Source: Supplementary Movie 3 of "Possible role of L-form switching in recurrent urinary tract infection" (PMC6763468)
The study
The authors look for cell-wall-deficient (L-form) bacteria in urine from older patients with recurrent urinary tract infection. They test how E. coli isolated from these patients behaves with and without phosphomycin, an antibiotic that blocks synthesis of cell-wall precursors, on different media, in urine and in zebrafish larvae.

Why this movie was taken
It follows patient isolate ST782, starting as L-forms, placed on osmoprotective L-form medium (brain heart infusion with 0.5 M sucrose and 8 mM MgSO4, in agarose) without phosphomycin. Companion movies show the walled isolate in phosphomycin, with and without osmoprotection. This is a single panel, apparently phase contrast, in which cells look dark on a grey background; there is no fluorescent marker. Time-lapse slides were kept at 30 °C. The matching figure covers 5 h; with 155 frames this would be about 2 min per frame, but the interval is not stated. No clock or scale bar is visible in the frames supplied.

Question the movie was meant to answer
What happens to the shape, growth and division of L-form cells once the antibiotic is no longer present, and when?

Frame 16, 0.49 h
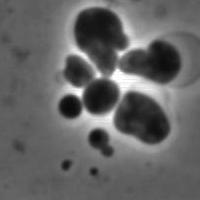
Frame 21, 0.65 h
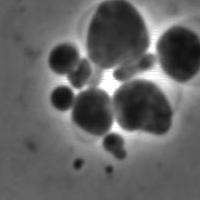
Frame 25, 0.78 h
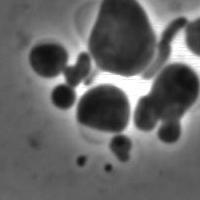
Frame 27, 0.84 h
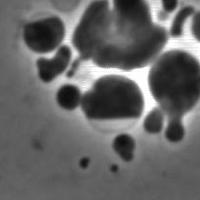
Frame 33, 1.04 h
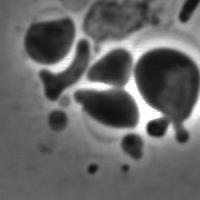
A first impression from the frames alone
The lobe that loses its cytoplasm is the one that recovers; the swelling bud bursts. Seen: the irregular daughter extrudes a bud (0.49-0.55 h) that becomes a large smooth sphere by 0.65 h while the parent stays small and lumpy. The sphere becomes the capped cell and is a ghost by 1.27 h. The shrunken parent elongates (0.97 h) and gives both the curved rod and the Y that found the followed rod lineage. A second donor lobe, the beaded strand beside the swelling round lobe, turns into an evenly wide curved tube (0.78-0.84 h) and may be the straight rod later seen at the edge. Known: if both lobes had equally tense fluid membranes, pressure would push the small bud back into the larger body. Inference: flow the other way suggests a stiffer donor, perhaps keeping old wall or elongation machinery, so cytoplasm escape may sort a wall-bearing remnant from a wall-free sphere. This goes beyond 'narrow cells survive' because it proposes why they are narrow and competent. Only one case is secure, and the emptied short rod beside the pear later fragments, which is a counterexample.

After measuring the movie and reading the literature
One emptied L-form lobe recovers; its bud bursts
After the antibiotic was withdrawn, one wall-less E. coli lobe squeezed most of its contents into a bud that swelled and burst while the shrunken lobe grew back into rods, but of five emptied or small lobes in the movie this is the only proven recovery, so losing cytoplasm does not by itself predict which lobe survives.

The event is real but single. After phosphomycin withdrawal, an irregular lobe of a dividing E. coli L-form puts out a bud at frame 17. Over three frames the lobe falls from 439 to 211 px while the bud grows from nothing to 478 px, an estimated loss of two thirds of the lobe's volume. Combined volume is unchanged in the first step and an uninvolved neighbour keeps its size, so contents most likely moved. By frame 19 the sum has risen by half, so part of the bud is growth or swelling. The bud becomes the capped sphere and a ghost at frame 40; the lobe gives the curved rod and the Y.

Matching Fig. 4c to frames gives 5 min per frame, not 2. Extrusion took about 15 min and the bud lived nearly two hours. Donor and bud then grew by the same factor, x4.6 and x4.5 in 65 min, so the donor did not win by growing faster.

As a rule, the claim fails its count. Of five donor or small lobes, one recovers, one leaves the field as a tube, and three fail: the giant's tail, the pear's rod and, scored loosely, the lobes under the right-hand cell. The other reversion movie opened shows no such sequence.

The proposed cause, retained wall or elongation machinery, is untested: nothing marks wall, MreB or cytoplasm. Movie 1 shows one similar emptying with the drug present (439 to 281 px while the sister swells), without return to rods by frame 73. Flow direction therefore does not report recovery in that event, though those recently walled cells could hold old wall.

My preferred reading is ordinary irregular division followed by fate that depends partly on shape. Four of four large round bodies with a visible end burst here, and narrow regions can orient wall synthesis in B. subtilis. But the matched-width test went against width alone: the pear's rod, as narrow as the recovering lobe, broke up. Size is not always fatal either: one round body in Movie 6 recovered, and giant protoplasts can regenerate.

The source paper's arrows follow this very lineage, and its text mentions irregular divisions, appendages and tubular cells, but the passages read do not compare donor and bud. The nearest paper opened reports that squeezed E. coli L-forms revert and large spheres do not. What remains new is one measured example; scoring many extrusions at matched width would decide whether donor status matters.

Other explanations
1. Old-wall or stiff-envelope sorting, as proposed (about 15%). For: small lumpy donor feeding a smooth sphere; Movie 1 shows that freshly bulging rods, which still carry wall, do the same, so emptying could indeed mark retained wall. Against: 3 of 5 lobes fail, one at matched width; no wall marker; no template is needed in B. subtilis. The pressure argument is weak: Laplace pressure opposes only the earliest bud, and contraction, squeezing by neighbours or a local hole would also drive flow.
2. Newly made wall narrows the donor while an unwalled patch herniates (about 12%). For: normal-width cells appear about then. Against: similar emptying with drug present (n = 1). Not distinguishable here.
3. Chance: one success among five lobes in a crowded field, with the published panel following the survivor (about 10% as the whole account; contributes to all).
4. Imaging artefact or overlap (about 3%). Against: neighbour stable, pairing visible frame by frame, sum conserved in the first step.

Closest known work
NEAREST: PMC7991099 (opened). E. coli L-forms made with penicillin, cefsulodin or fosfomycin revert when trapped at 0.7 um but stay large spheres at 1.1 um; deformation is called critical for return to rods. Same: deformed cells recover, big spheres do not. Differs: no donor/bud comparison in the passages read. What is left as new: one measured example of a lobe shedding about two thirds of its volume into a bud that bursts, then making rods.
PMC5854468 (opened): B. subtilis spheres regain rods locally from narrow bulges, or from near-rod daughters. Differs: there the bulge becomes the rod; here its parent lobe does.
PMC6463199 (opened): E. coli giant protoplasts regenerate through irregular forms with three or more poles. Same: Y-like forms. Against size being fatal.
PMC3989771 (opened): B. subtilis L-forms regain rods without a wall template.
PMC8372035 (opened): E. coli bulge at a wall defect, swell and lyse under a beta-lactam; walled cells, not L-forms.
PMC10272550 (opened): B. subtilis bulging and L-form escape.
PMC10602287 (abstract opening only): V. cholerae spheroplasts eliminate excess periplasm before elongating; not opened further.
Billings 2014 and Ranjit and Young 2013: cited in PMC7991099, not opened.

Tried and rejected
Measurements against my own reading: (1) the pear's rod matches the recovering lobe in width (10-12 px) and dies, so width is not sufficient; (2) Movie 6's followable round body recovers without bursting; (3) combined donor plus bud volume rises 50-60% by frame 19, so not all of the bud is transferred content; (4) width medians vary by about 2-3 px with threshold, and at threshold 95 the frame 20 donor merges with a neighbour.
Rejected: paling artefact (two thresholds, neighbour control); faster donor growth (equal fold); donor status as predictor (3 of 5 fail). Threshold-90 donor masks after about frame 28 may include neighbours. Could not follow the strand-derived tube after it leaves the field; field jumps at frames 48, 53, 58. Searches 31 and 33 did not return Billings or Ranjit. No other movie of L-form reversion in culture is listed; zebrafish reversion (Movie 9) was not opened.

